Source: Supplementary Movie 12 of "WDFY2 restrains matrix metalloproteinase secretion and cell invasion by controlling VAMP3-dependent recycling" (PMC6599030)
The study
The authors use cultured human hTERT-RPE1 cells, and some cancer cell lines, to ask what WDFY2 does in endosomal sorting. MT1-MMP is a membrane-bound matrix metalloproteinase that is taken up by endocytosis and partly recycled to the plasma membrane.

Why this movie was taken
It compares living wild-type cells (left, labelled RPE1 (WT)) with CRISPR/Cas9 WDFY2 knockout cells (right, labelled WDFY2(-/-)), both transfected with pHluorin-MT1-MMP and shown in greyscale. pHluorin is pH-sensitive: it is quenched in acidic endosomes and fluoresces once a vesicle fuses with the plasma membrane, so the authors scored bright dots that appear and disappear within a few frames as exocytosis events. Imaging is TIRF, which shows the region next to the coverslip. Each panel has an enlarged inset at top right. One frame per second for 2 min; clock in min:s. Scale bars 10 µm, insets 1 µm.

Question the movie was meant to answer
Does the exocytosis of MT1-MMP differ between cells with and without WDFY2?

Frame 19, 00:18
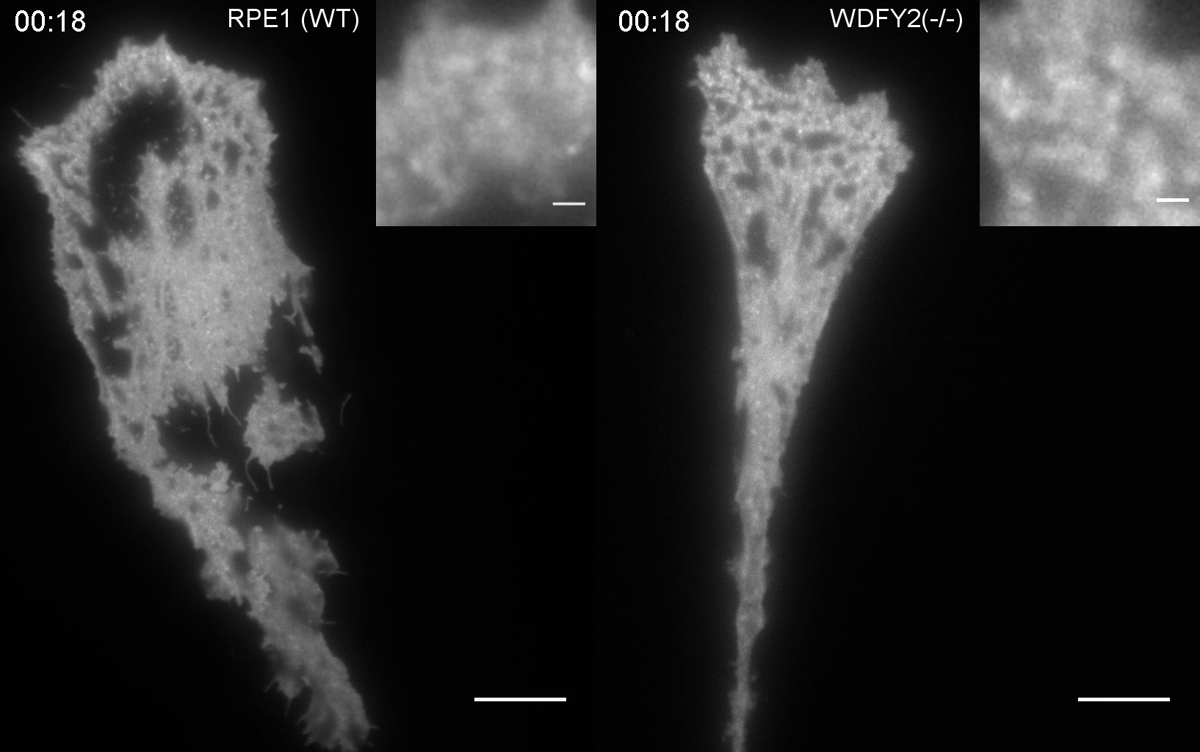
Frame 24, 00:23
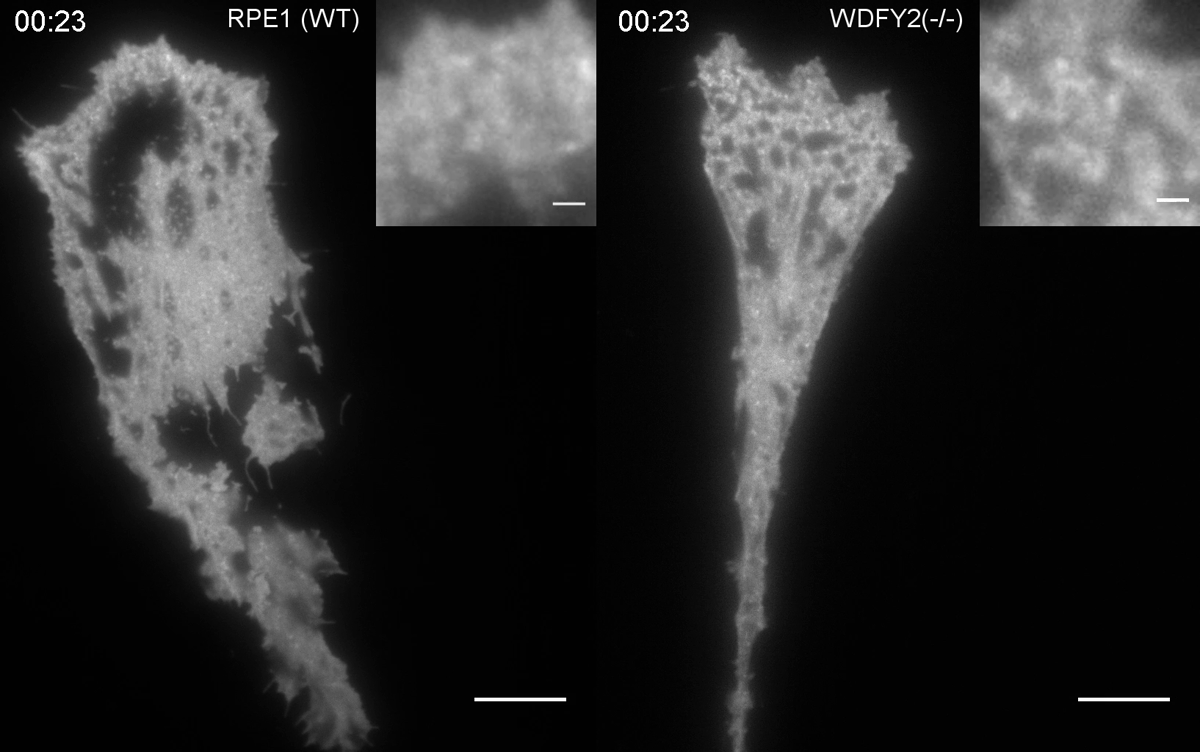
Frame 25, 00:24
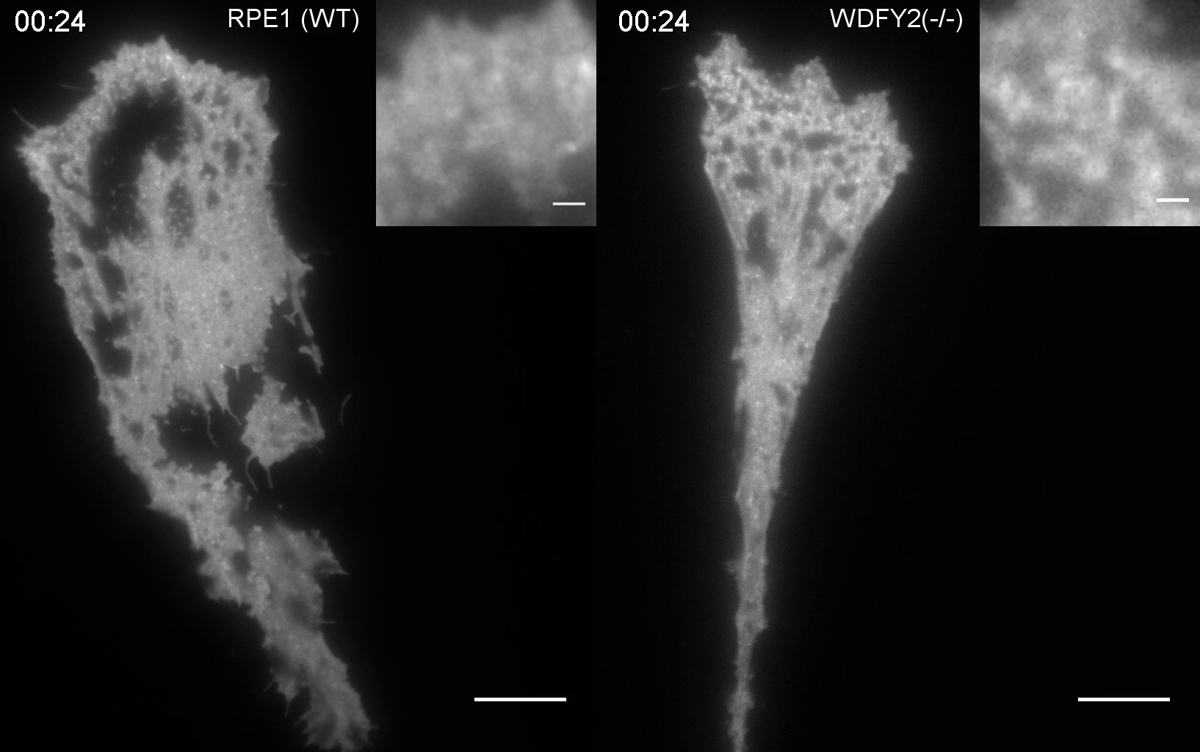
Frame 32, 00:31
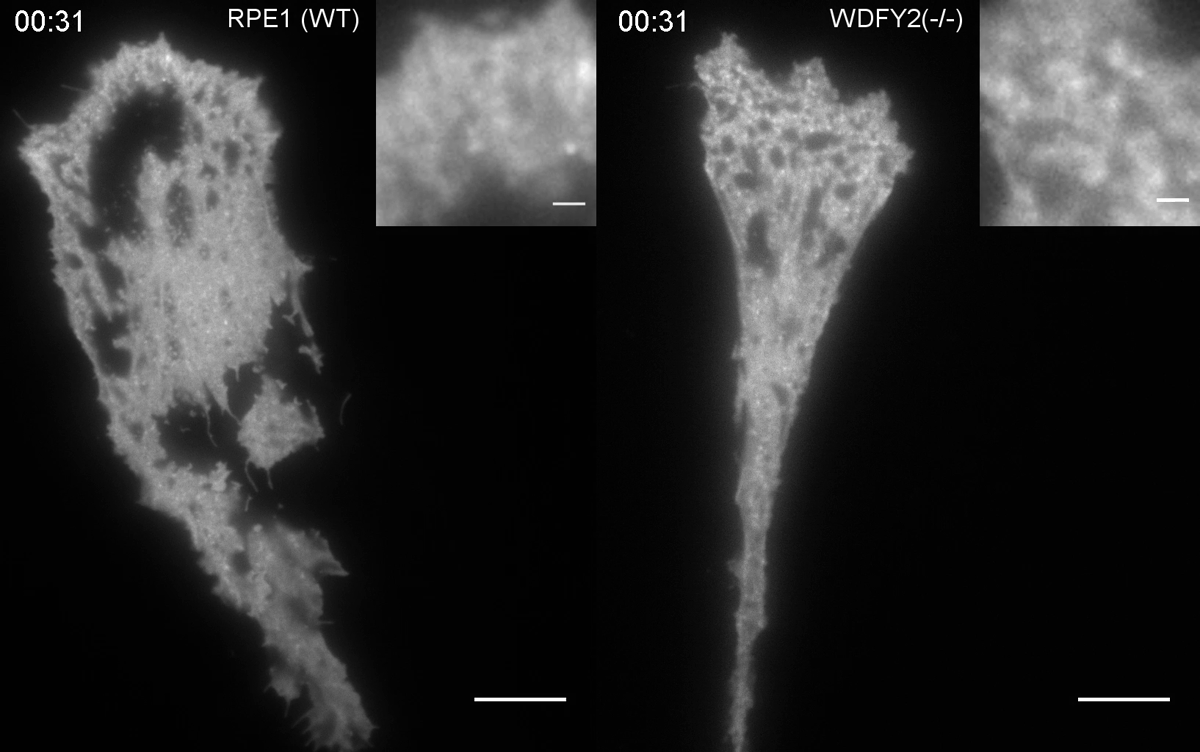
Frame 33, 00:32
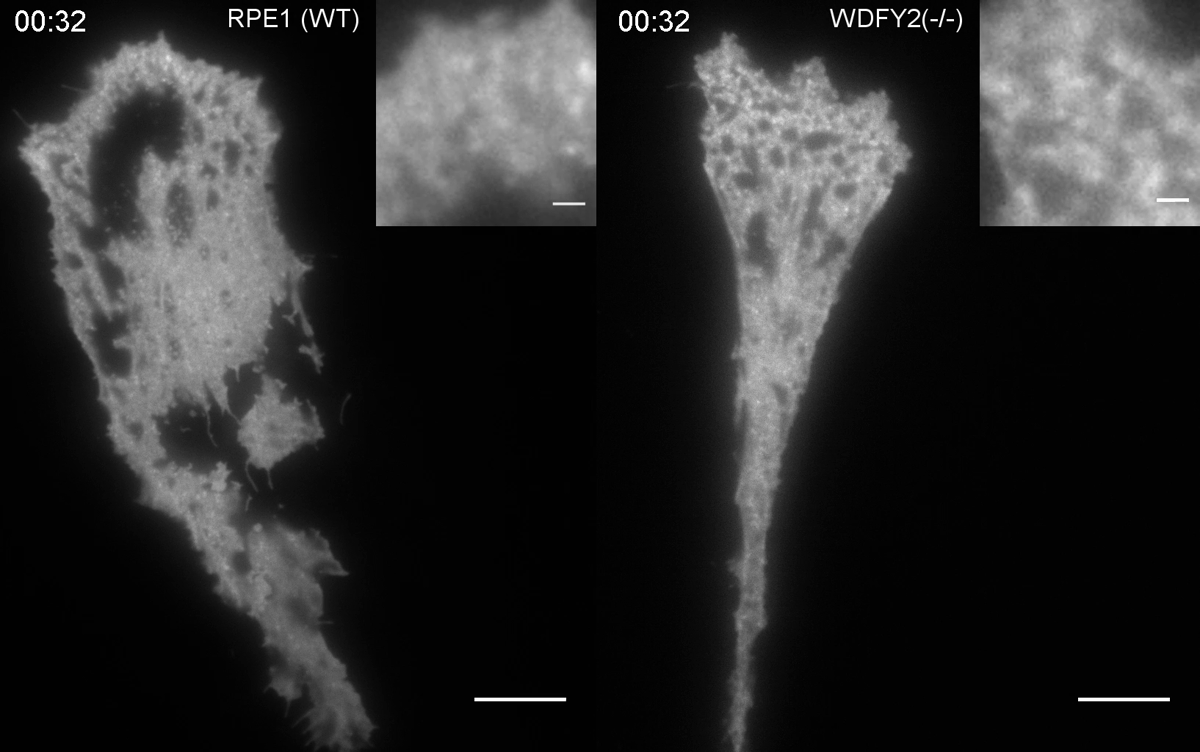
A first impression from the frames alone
MT1-MMP gathers repeatedly at lasting sites beside a membrane-height boundary, two of them about 0.4 µm apart. Seen: one rim site lasts from about 00:13 to nearly the end. A second builds from about 00:20 and fades by about 00:42. A third emerges around 01:17, brightens over several seconds and is still strong at 02:00; it lies about 0.4 µm from the second by my earlier notes. In the inset the third site forms close to the tip of a dark wedge reaching in from the gap, and a small dark zone flanks it. Known: an open carrier normally loses freely diffusing cargo within seconds, whereas clathrin-coated structures and adhesion-linked clusters hold cargo for tens of seconds. Inference: a reusable capture site for MT1-MMP (long-lived coat, adhesion or nascent invadopodium-like spot) may sit where the ventral membrane bends away from the glass. The bright spots could then report retention or the start of retrieval, the opposite step to the one the movie was made to score.

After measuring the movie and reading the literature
Lasting MT1-MMP spots: one fixed, one glides
In one normal cell, one spot of fluorescent MT1-MMP switched on within about two seconds and stayed fixed for nearly two minutes, while another clearly slid about 1 micrometre rearward as it brightened beside a dark gap, so repeated use of one fixed gathering site is not shown.

Not tested first: no second colour, membrane dye or acid wash exists for this movie, so neither the cause of the lasting spots nor whether they hold more MT1-MMP or merely lie closer to the glass can be decided. The test of a gap-edge preference came out against the claim.

MT1-MMP must stay on the cell surface to cut matrix, so its fate after delivery matters. The movie was made to count deliveries. The first reader saw spots that last and proposed a reusable capture site beside a dark gap. All three spots exist, in one wild-type cell. They do not behave alike.

Site 1 appears over frames 14-16, is about 0.3 µm wide, and stays within about 30 nm to 02:00. Drift is small. Retained cargo after fusion is the simplest reading; fusion and the holder are inferred.

Site 3 is not born where site 2 was. Its bright peak leaves a patch 0.9 µm away, becomes a streak, rounds up and slides about 1 µm rearward, slowing from 2.9 to 0.4 µm/min while its excess signal more than triples. The quoted 0.4 µm is an endpoint distance. Site 2 moves little: an early estimate of 1.1 µm/min fell to about 0.45 with a better test, so only one of three spots clearly glides. One finding favours the first reader: a faint membrane finger persists at site 2, and site 3's streak touches it. A shared stalling or gathering place at the gap lip is thus possible, but a fixed capture site is not shown.

Rearward actin flow could carry site 3, but most nearby membrane texture does not move, site 2 hardly moves, and moving VAMP3 dots go in mixed directions. A fold or pit of membrane is almost as likely.

A preference for gap edges first seemed present in the wild-type cell. It was absent in the knockout cell and in both VAMP3 cells, and most of the hits shown were corners of the outline. I reject it.

The paper scored only dots lasting a few frames. In Fig. 6c site 3 is visible but unmarked. Fig. 5 and Supplementary Fig. 6 do not address lasting surface spots. The nearest paper, PMC8425857, already describes surface MT1-MMP puncta near long-lived coated pits. What is left is one gliding patch in one cell: a modest lead. Two-colour TIRF with a membrane dye, then actin and AP2, would decide it.

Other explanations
1. One reusable fixed place for sites 2 and 3. For: endpoints 0.33-0.39 µm apart; the finger at site 2 persists and site 3's streak touches it at frames 77-79, so site 3 may take in material there. Against: site 3's bright peak starts 0.9 µm away and travels in. About 0.15.
2. Membrane height or shape only (fold, ruffle, pit). For: streak rounding to a dot beside a shifting dark wedge; finger at site 2. Against: compact tripled excess, though TIRF depth could do this. About 0.4; not excludable.
3. Clathrin-coated structure or adhesion. Site 1 about 0.4; site 3 about 0.1 (1 µm glide).
4. Nascent invadopodium/podosome. No marker or matrix readout in this movie. About 0.1.
5. Near-neutral bright carrier beneath the membrane. Site 3 moves, but slowly and while brightening. About 0.15.
6. Imaging artefact. Drift small, both panels agree, neighbours fixed. Below 0.03.
7. No true gap-edge preference: hits are mostly outline corners, KO and VAMP3 negative. About 0.65.

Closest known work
NEAREST: PMC8425857 (opened): dotty surface MT1-MMP-pHluorin close to AP2-positive coated pits in starved MDA-MB-231 cells, with more long-lived pits (lifetime over 295 s) and long-lived TKS5 puncta. Same: MT1-MMP gathered in surface spots, AP2 retention proposed. Differs: cancer cells, starvation, collagen or gelatin; no glide or gap lip in what I read. Left as new: one gliding, brightening patch.
PMC4764922 (opened): TIRF of MT1-MMP-pHluorin; bursts more stable in SKBR3 than 3T3-neu. Differs: no motion analysis in passages read.
PMC6814785 (opened): surface MT1-MMP-pHluorin at TKS5 invadopodia on collagen. Differs: fibre contacts.
PMC7072721 (opened): MT1-MMP binds ERM actin linkers that govern gathering at actin-rich structures. Differs: no glide.
PMC12849310 (not opened, abstract opening): membrane components did not follow cortical retrograde flow in detached Dictyostelium; a caution.
PMC3325185 (not opened, abstract opening): rapid MT1-MMP turnover at invadopodia.

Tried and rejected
Sites 2 and 3 as one fixed place (not supported by tracking). My own earlier reading that site 2 also glides at about 1.1 µm/min: withdrawn, since peak tracking gives about 0.45. Gaussian fits of site 3 failed to converge. An early site 3 tracker locked onto the pre-existing patch before frame 70, so only frames from about 73 on are used. Gap-edge tests rejected after a montage showed outline corners; a stricter spot threshold left 3 or fewer WT sites, untestable. Nearest-neighbour clustering (0.17 vs 0.04 random in WT; 0 vs 0.02 in KO) has the same contamination. VAMP3 gliders may include identity switches. Local flow: mostly zero, with small rearward shifts in 2 of 8 late patches, one containing site 3 itself and one beside site 1.

